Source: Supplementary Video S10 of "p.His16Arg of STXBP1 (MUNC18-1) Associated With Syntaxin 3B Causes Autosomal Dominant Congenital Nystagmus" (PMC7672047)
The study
The authors study a variant of human STXBP1 (MUNC18-1), a protein involved in neurotransmitter release, found in a family with congenital nystagmus. They use C. elegans carrying the unc-18(e81) mutation (unc-18 is the worm homolog) and express worm or human versions of the gene in it.

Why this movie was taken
It is one of six recordings of individual worms, one per strain. This one should be an unc-18(e81) young adult carrying a transgene of C. elegans unc-18 cDNA under the snb-1 promoter with a GFP tag. The view is greyscale, through a stereomicroscope, with no fluorescence shown. The worm is on an NGM agar plate with an OP50 E. coli lawn, after 10-15 min of adaptation. Recordings are stated to last one minute. Single panel; no scale bar or clock.

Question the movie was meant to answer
How does a worm of this strain move on the plate during the recording?

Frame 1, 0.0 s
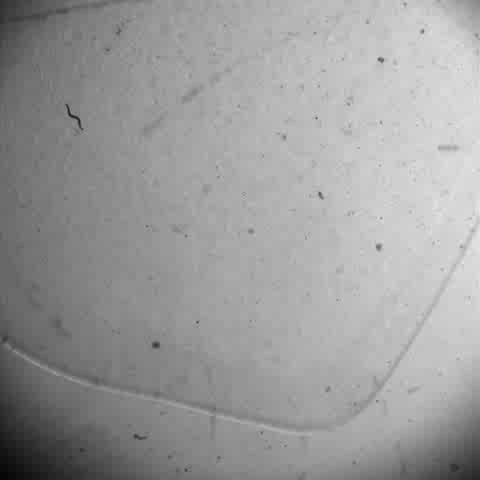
The animal is a young adult worm lying within what is probably the OP50 lawn, whose rim would be the long curved ridge across the plate. C. elegans crawls by passing dorsoventral bends along its body. Cholinergic motor neurons contract body-wall muscle on one side while GABAergic neurons relax the opposite side, and proprioceptive coupling carries the bend from segment to segment. Each contraction depends on synaptic vesicle fusion. UNC-18 binds the syntaxin UNC-64 and helps it assemble with SNB-1 and the SNAP-25 homolog into the SNARE complex that drives fusion. In other work, worms lacking UNC-18 release little transmitter and are severely uncoordinated, close to paralysed. This animal should carry worm unc-18 restored in neurons by the snb-1 promoter, so the movie probes whether that copy supports enough release for travelling body waves and forward progress.

At the start, the worm holds a shallow S, with bends to alternating sides along its length. Dorsal and ventral muscles are therefore unequally shortened at different body levels, as expected during crawling. A still posture cannot show whether the wave is travelling, however, because uncoordinated worms can also rest bent. Head and tail cannot be told apart at this magnification, so direction, speed and the extent of rescue remain open.

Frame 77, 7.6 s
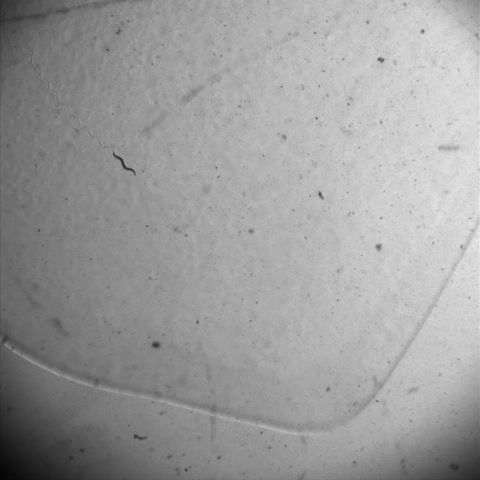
The worm is crawling steadily forward, so its motor circuit is passing bends along the whole body and turning them into thrust. It covers roughly two body lengths in 7.6 s, with similar steps between samples and no visible pause, reversal or sharp turn. The leading end, very probably the head, swings to alternate sides, and the trunk carries alternating bends behind it. The trailing end leaves a fine sinuous track that follows the animal's path, as expected when each segment follows the one ahead with little sideways slip.

This settles the earlier doubt: the S-shape belonged to an actively travelling wave. Sustained propulsion needs repeated, coordinated transmitter release at the neuromuscular junctions, so if the inferred strain is right, the neuronal worm UNC-18 probably supports substantial SNARE-driven fusion. Near-paralysis, known from unc-18 mutants, is not seen here. Whether speed is fully wild-type cannot be judged without a control.

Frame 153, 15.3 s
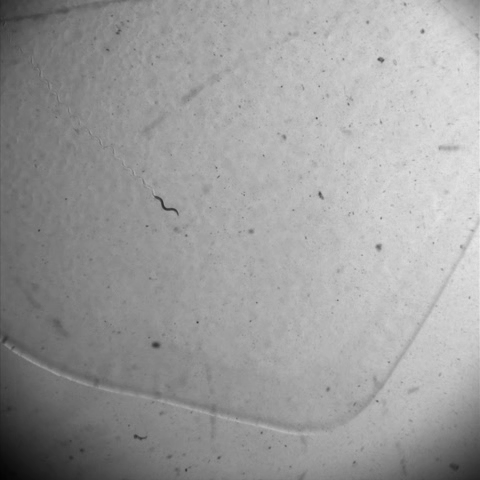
The worm is in a sustained forward run, with its motor circuit still driving body waves and no switch into reversal or turning. It advances about two more body lengths in 7.7 s by passing roughly four waves down the trunk, about 0.55 per second. Its pace sags slightly near 12 s and recovers by the end, and the wave rate changes little with it.

The head end keeps bending to alternate sides, and the heading wanders only mildly, so dorsal and ventral bending probably stay well balanced. The new track continues the older one as a regular sinuous groove, recording repeated bends of similar size. Transmitter release therefore shows no obvious fatigue over about 15 s, which fits adequate UNC-18 function if the strain is as inferred.

In other work, worms on food alternate between slow, local dwelling and faster, straighter roaming, promoted by serotonin and PDF-1 respectively (PMC10752585). This run resembles roaming, although it is too short to assign a state and the lawn boundary is uncertain.

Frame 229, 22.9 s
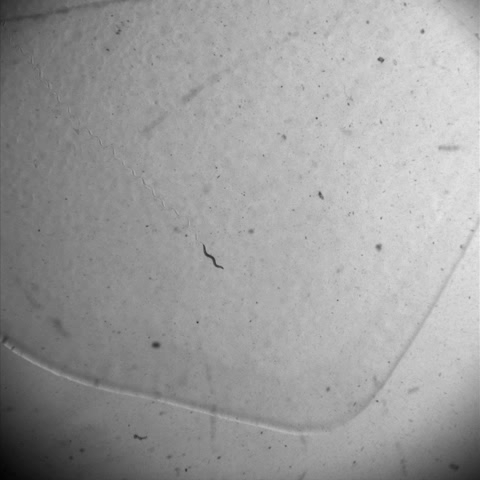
The worm keeps running forward, but it now steers as well: its heading veers gently to one side until about 20 s, by roughly 20 degrees, then swings back toward the original line. The head leads throughout, with no pause, reversal or sharp omega-like turn, and the new groove curves slightly with the path. The animal covers about 2.4 body lengths. It runs a little faster during the veer, at just over 0.3 lengths per second, then drops by about a fifth over the last two seconds, so its shorter late steps are a real, mild slowing.

A shallow curve like this probably comes from head bends that are briefly larger or longer on one side, with the trunk following the head's path. In other work, SMD head motor neurons control head steering during forward crawling (PMC6010301) and SMB neurons set bend amplitude (PMC4549117). Here it could be sensory steering or spontaneous wandering.

If the strain is as inferred, restored UNC-18 appears to support graded adjustment of head bending as well as sustained propulsion.

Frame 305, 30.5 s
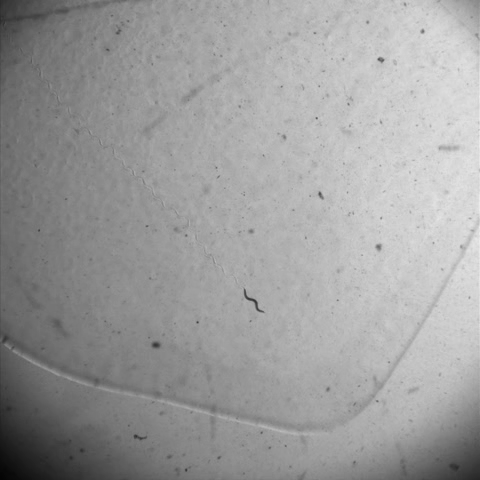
The worm keeps its forward run going on a nearly straight course, so the shallow veer of the previous interval has not grown into a turn. It again advances about two body lengths without a pause or reversal, but it changes gear on the way. Its pace sinks to about 0.23 lengths per second near 25 s, then climbs to about 0.33 by 30 s.

The wave rate follows the same course, from a little under 0.5 per second to about 0.6, and averages four waves over the interval. Each wave carries the animal about half its end-to-end length throughout most of this change, close to the spacing of the bends on a body holding just under two waves. The motor circuit is therefore adjusting speed mainly through the rhythm of bending rather than through slip.

Each wave requires muscles on opposite sides to be recruited in turn, so release has remained well timed for 30 s. If the strain is as inferred, this fits functional rescue by neuronal UNC-18. The worm is still several body lengths from the probable lawn rim, so contact did not cause the change of pace; arousal or ordinary variation could have.

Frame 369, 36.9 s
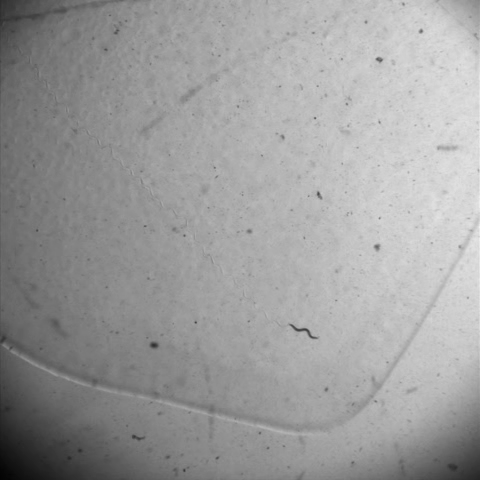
The worm steers through a broader curve while still running forward. From about 31.6 to 35 s its head leads the path to one side by roughly 30 degrees, and the trunk follows along the bent groove. By 36.9 s the front is beginning to bend back toward the older line, although most of the turn still stands. The body keeps its alternating bends and passes about four waves in 6.4 s, advancing just over two body lengths. That is a brisker pace than in the previous interval, without a pause, reversal or omega-like turn, so propulsion continues through the turn.

Head and neck motor neurons probably shifted the balance of bending over a few cycles, while the trunk circuit passed each altered bend backward. The worm lies on its side when crawling, so this is a dorsal or ventral bias, but which cannot be told here. The turn starts several body lengths from the probable lawn rim, so contact did not trigger it; a chemical or oxygen gradient, or spontaneous wandering, could have.

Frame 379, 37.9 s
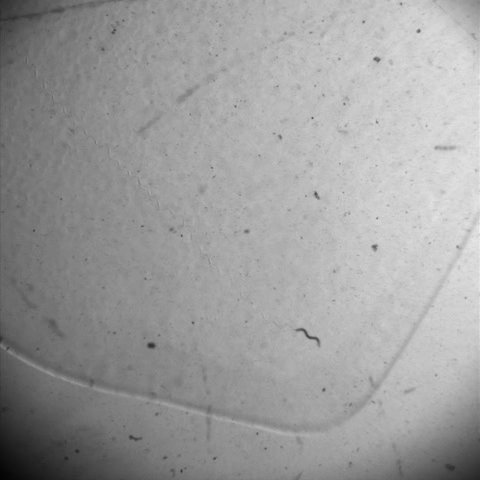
The worm is still running forward, and this second shows the crawling mechanism directly: the head makes each new bend, and the rest of the body slides through it. The head starts nearly in line with the path, then curls steadily to one side, as head and neck muscles there presumably shorten while their opposites relax. Measured against debris on the plate, the trunk bends stay almost fixed as the tail passes along them. Relative to the body, each bend therefore travels tailward, which supports the earlier low-slip assumption.

The animal advances about a third of its length, so its pace is unchanged. It passes a little over half a wave, consistent with about 0.6 waves per second.

This head bend points away from the recent turn, back toward the earlier course. Part of it is the normal opposite half-swing, but the path under the body is coming back too, so the steering bias of the turn has probably ended and begun to reverse.

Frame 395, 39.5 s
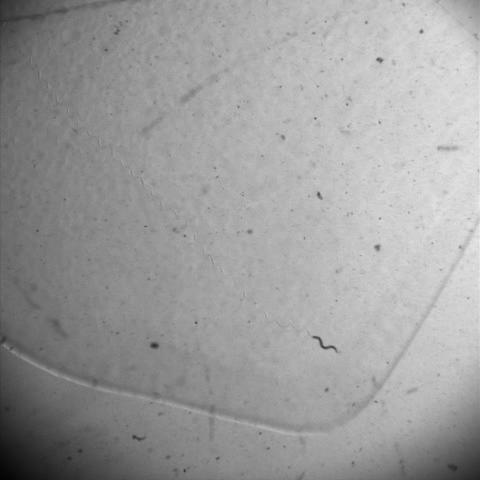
The worm completes one full undulation cycle, so its motor circuit is still alternating the two sides of body-wall muscle in turn. The head leaves the bend it held at 37.9 s, swings through the path to the opposite side by about 38.7-39.0 s, and is bending back by 39.5 s. The trunk is close to mirror-reversed midway and then nearly regains its starting shape. As one side's muscles shorten, inhibition probably relaxes the opposite side, and the pattern then switches.

The cycle takes about 1.6 s, or roughly 0.6 per second, and carries the animal about half its end-to-end length. That equals about one groove repeat, so slip remains small and the pace agrees with the earlier estimate.

The body now lies along a course swung back by about 20 degrees since the turn ended near 35 s, so most of that turn has been undone. The bend at 37.9 s was thus both one half of the ordinary head swing and part of this return. The worm is about two body lengths from the probable rim, without slowing or reversing.

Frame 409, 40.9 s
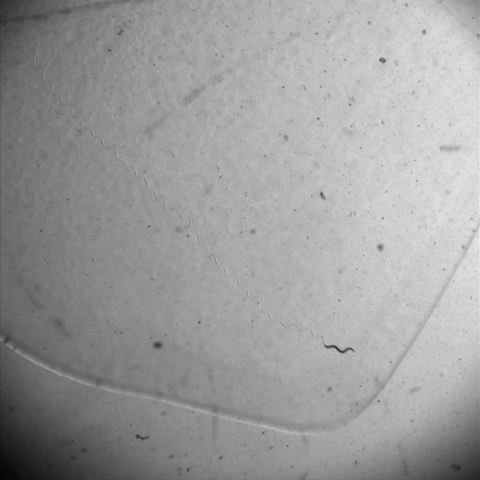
The worm passes a deep bend from its mid-trunk off the tail while its head lays down shallower bends, so local differences in bend size travel backward with the wave. The deep bend stays almost fixed against nearby debris, and the tail reaches it by about 40.7-40.9 s. Proprioceptive coupling between neighbouring trunk segments, attributed in other work to B-type motor neurons (PMC8560089), probably preserves this shape as it moves along the body.

The head swings to the opposite side by 40.2-40.4 s and begins to bend back by 40.9 s. That is about four-fifths of a cycle in 1.4 s, with an advance of about 0.4 end-to-end lengths, so pace and slip look unchanged.

The front now points further toward the side of the earlier turn. Part of this is wave phase, but the unequal bends suggest that the head and neck motor circuit is again biasing steering; another cycle is needed to tell. The worm is still just under two body lengths from the probable rim, so contact cannot explain it.

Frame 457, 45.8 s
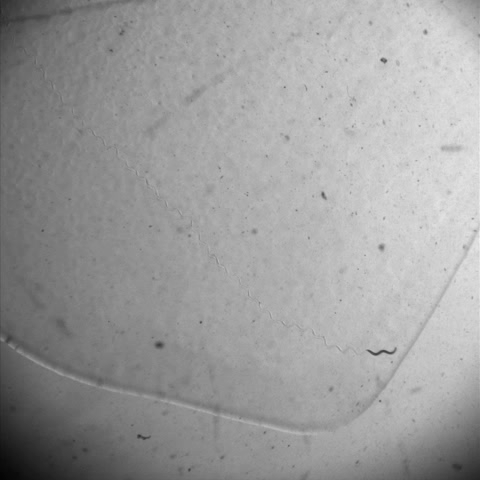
The worm has turned further to the same side while crawling at a nearly unchanged pace, so the unequal bends at 40.9 s did belong to a real steering change. The groove laid since then runs about 20 degrees off the preceding stretch, and the early part of this interval accounts for most of that shift. Head and neck motor neurons probably biased a cycle or two, then returned to more balanced bending.

The head alternates sides about every 0.9 s, giving a little over two and a half cycles in 4.9 s and an advance of about one and a half end-to-end lengths. That is about 0.55 per second, close to the earlier rate, so release timing still holds.

By 45.8 s the head is about half a length from the probable rim along its heading, and it curls more sharply than in its earlier swings to that side. It may be sensing the edge, where bacteria are denser in other work (PMC10752585), but a single deep bend could also be ordinary variation. No slowing or reversal has followed yet.

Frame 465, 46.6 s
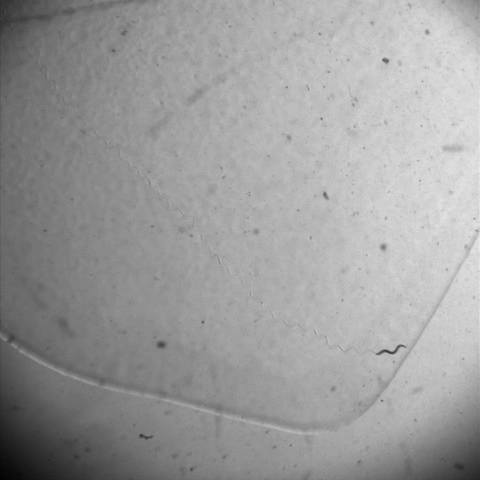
The worm releases the sharp head bend and swings to the opposite side, so at 45.8 s it was starting neither a reversal nor an omega-like turn. The head uncurls through about 46.2 s and its tip is bending over the other way by 46.5-46.6 s. Head and neck muscles on the bent side presumably relax as their opposites shorten. The earlier bend now lies behind the head, almost fixed against the plate as the body slides through it, so trunk circuits are still taking up what the head initiates.

About half a cycle in 0.8 s carries the animal roughly a quarter of its end-to-end length, so the pace holds near 0.6 per second. The deep bend has tilted the front further toward the side of the recent turn, although part of that is wave phase.

The head tip is now just short of the probable rim, still without slowing. This weakens the idea that the sharp curl was an edge response, but cannot exclude subtle steering.

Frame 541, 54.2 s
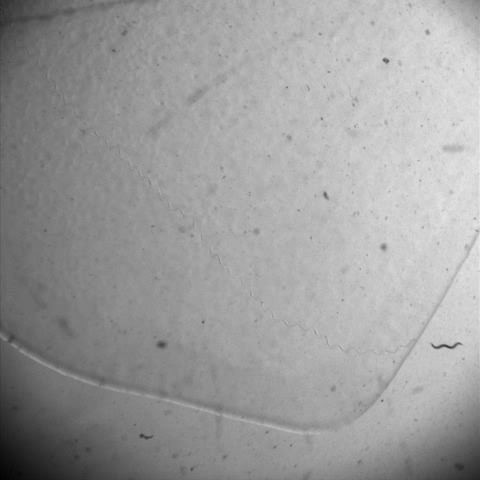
The worm leaves the probable lawn without a visible reversal, so its motor circuit keeps forward waves running across the boundary, but more slowly. The head tip meets the rim at about 47.5 s, is past it by about 48.2 s, and the tail clears it soon after 51.7 s. During the crossing the body forms a deep arch over the rim, and the path swings back from the earlier turn by roughly 40 degrees before partly returning. This may be sensory steering, a mechanical effect of the ridge, or spontaneous wandering.

No clear groove forms beyond the rim, which supports reading the inside as a soft bacterial film. In other work, head pokes followed by reversal are the commonest response at a lawn edge and leaving is the rarest (PMC10752585).

The animal covers about 1.9 end-to-end lengths in 7.6 s. From about 49 s its pace falls by more than a third, from about 0.32 to 0.20 lengths per second. The wave rate drops by about a quarter, to a little over 0.4 per second, while the bends stay deep until about 53 s, so the rhythm slows before the bends shrink. If the strain is as inferred, restored UNC-18 still supports coordinated crawling on the new surface.

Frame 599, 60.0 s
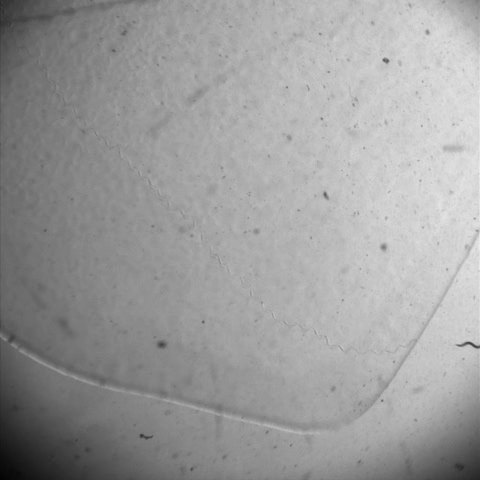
The worm stays in forward mode but slows further outside the probable lawn. Its tail advances only about 0.8 end-to-end lengths in 5.8 s, roughly half the on-lawn pace. There is no visible reversal or sharp turn. The slowest progress, around 57-58 s, comes as the body bends flatten, and the tail then moves at about a third of its on-lawn speed. The head passes out of view at about 58 s. Deeper bends then enter the visible trunk from the front, and the tail's steps lengthen again by 59-60 s, so the animal has not stopped.

Shallower bends probably give less thrust, perhaps because the motor drive dipped or because the exposed agar resists or grips the body differently. In other work, worms often crawl faster off food than on it (PMC4814519), so simple food-dependent slowing does not explain this. Hesitation after losing food cues is possible, but neuromuscular fatigue is less likely given the recovery.

Over the minute, this worm shows sustained, coordinated forward crawling with gradual steering. If the strain is as inferred, that supports substantial functional rescue by neuronal UNC-18, although full wild-type performance needs controls.

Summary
*C. elegans* crawls when motor neurons alternately contract dorsal and ventral body-wall muscle and bends pass from head to tail. This needs timed vesicle fusion, which UNC-18 supports by helping SNARE complexes assemble. The worm crawled forward throughout, covering roughly 16 end-to-end lengths, with no visible reversal, lasting pause or omega-like turn. To about 30 s it ran nearly straight, apart from a shallow veer around 20 s, while its pace drifted between about 0.23 and 0.33 lengths per second, slowest near 25 s, with the wave rate following. At 31.6-35 s it turned about 30 degrees, swung back about 20 by 38-39 s, then turned to the first side again, so that at the rim it headed some 65 degrees off its starting line. From 37.9 to 46.6 s the head visibly made new bends and the trunk slid through them with little slip, at just under 0.6 cycles per second. The worm crossed the probable lawn rim from about 47.5 to 52 s, and its path swung part of the way back. Its rhythm slowed from about 49 s, and outside it fell to about half its earlier pace, with flatter bends around 57-58 s. The head left the view at about 58 s, and deeper bends then returned.

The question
The movie answers clearly how this individual moved: by sustained, coordinated forward undulation with gradual steering. Travelling waves are best shown at 37.9-41 s, and the regular groove at 22.9, 45.8 and 60.0 s records the same rhythm. The slowing shows at 50-60 s.

It answers only partly for the strain. One worm cannot give typical speed or variation, and its identity is inferred. If that is right, neuronal worm UNC-18 probably restores substantial locomotion, since the near-paralysis known from *unc-18* mutants (PMC8614121) is absent. In the companion recording Video 9, whose strain is not stated, a worm covered only two to three body lengths in its minute, so the same plates and optics do reveal poor movement. Equivalence to wild type needs controls, and this movie says nothing about the human variant.

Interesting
1. The worm slowed while crossing the probable rim and outside it. The wave rate fell first, while the bends were still deep, and the bends flattened only after about 53 s. This could reflect hesitation after losing food cues, reduced motor drive, or changed surface resistance. I am confident of the slowing and its order, but not of its cause. Crossings by wild-type and rescued worms, on live lawns and on bacteria-free films with similar rims, would separate these.

2. Steering came in bouts before the rim: a turn, a partial return, then further turning to the first side, for a net change of about 65 degrees. They may be steering along an oxygen or odour gradient, or chance; the partial return makes a steady gradient response less compelling. Confidence in the turns is high, in sensory steering low. Many tracks analysed against distance from the edge, with oxygen held uniform or sensory mutants, would test this.

3. No reversal appeared in a minute, even at the lawn edge, where reversal is the commonest response in other work (PMC10752585). The worm may have been roaming, or *snb-1*-driven expression might alter the balance of forward and reverse circuits. The second idea is speculative. Longer recordings comparing wild type and several independent transgenic lines, with UNC-18 levels measured, would test it.

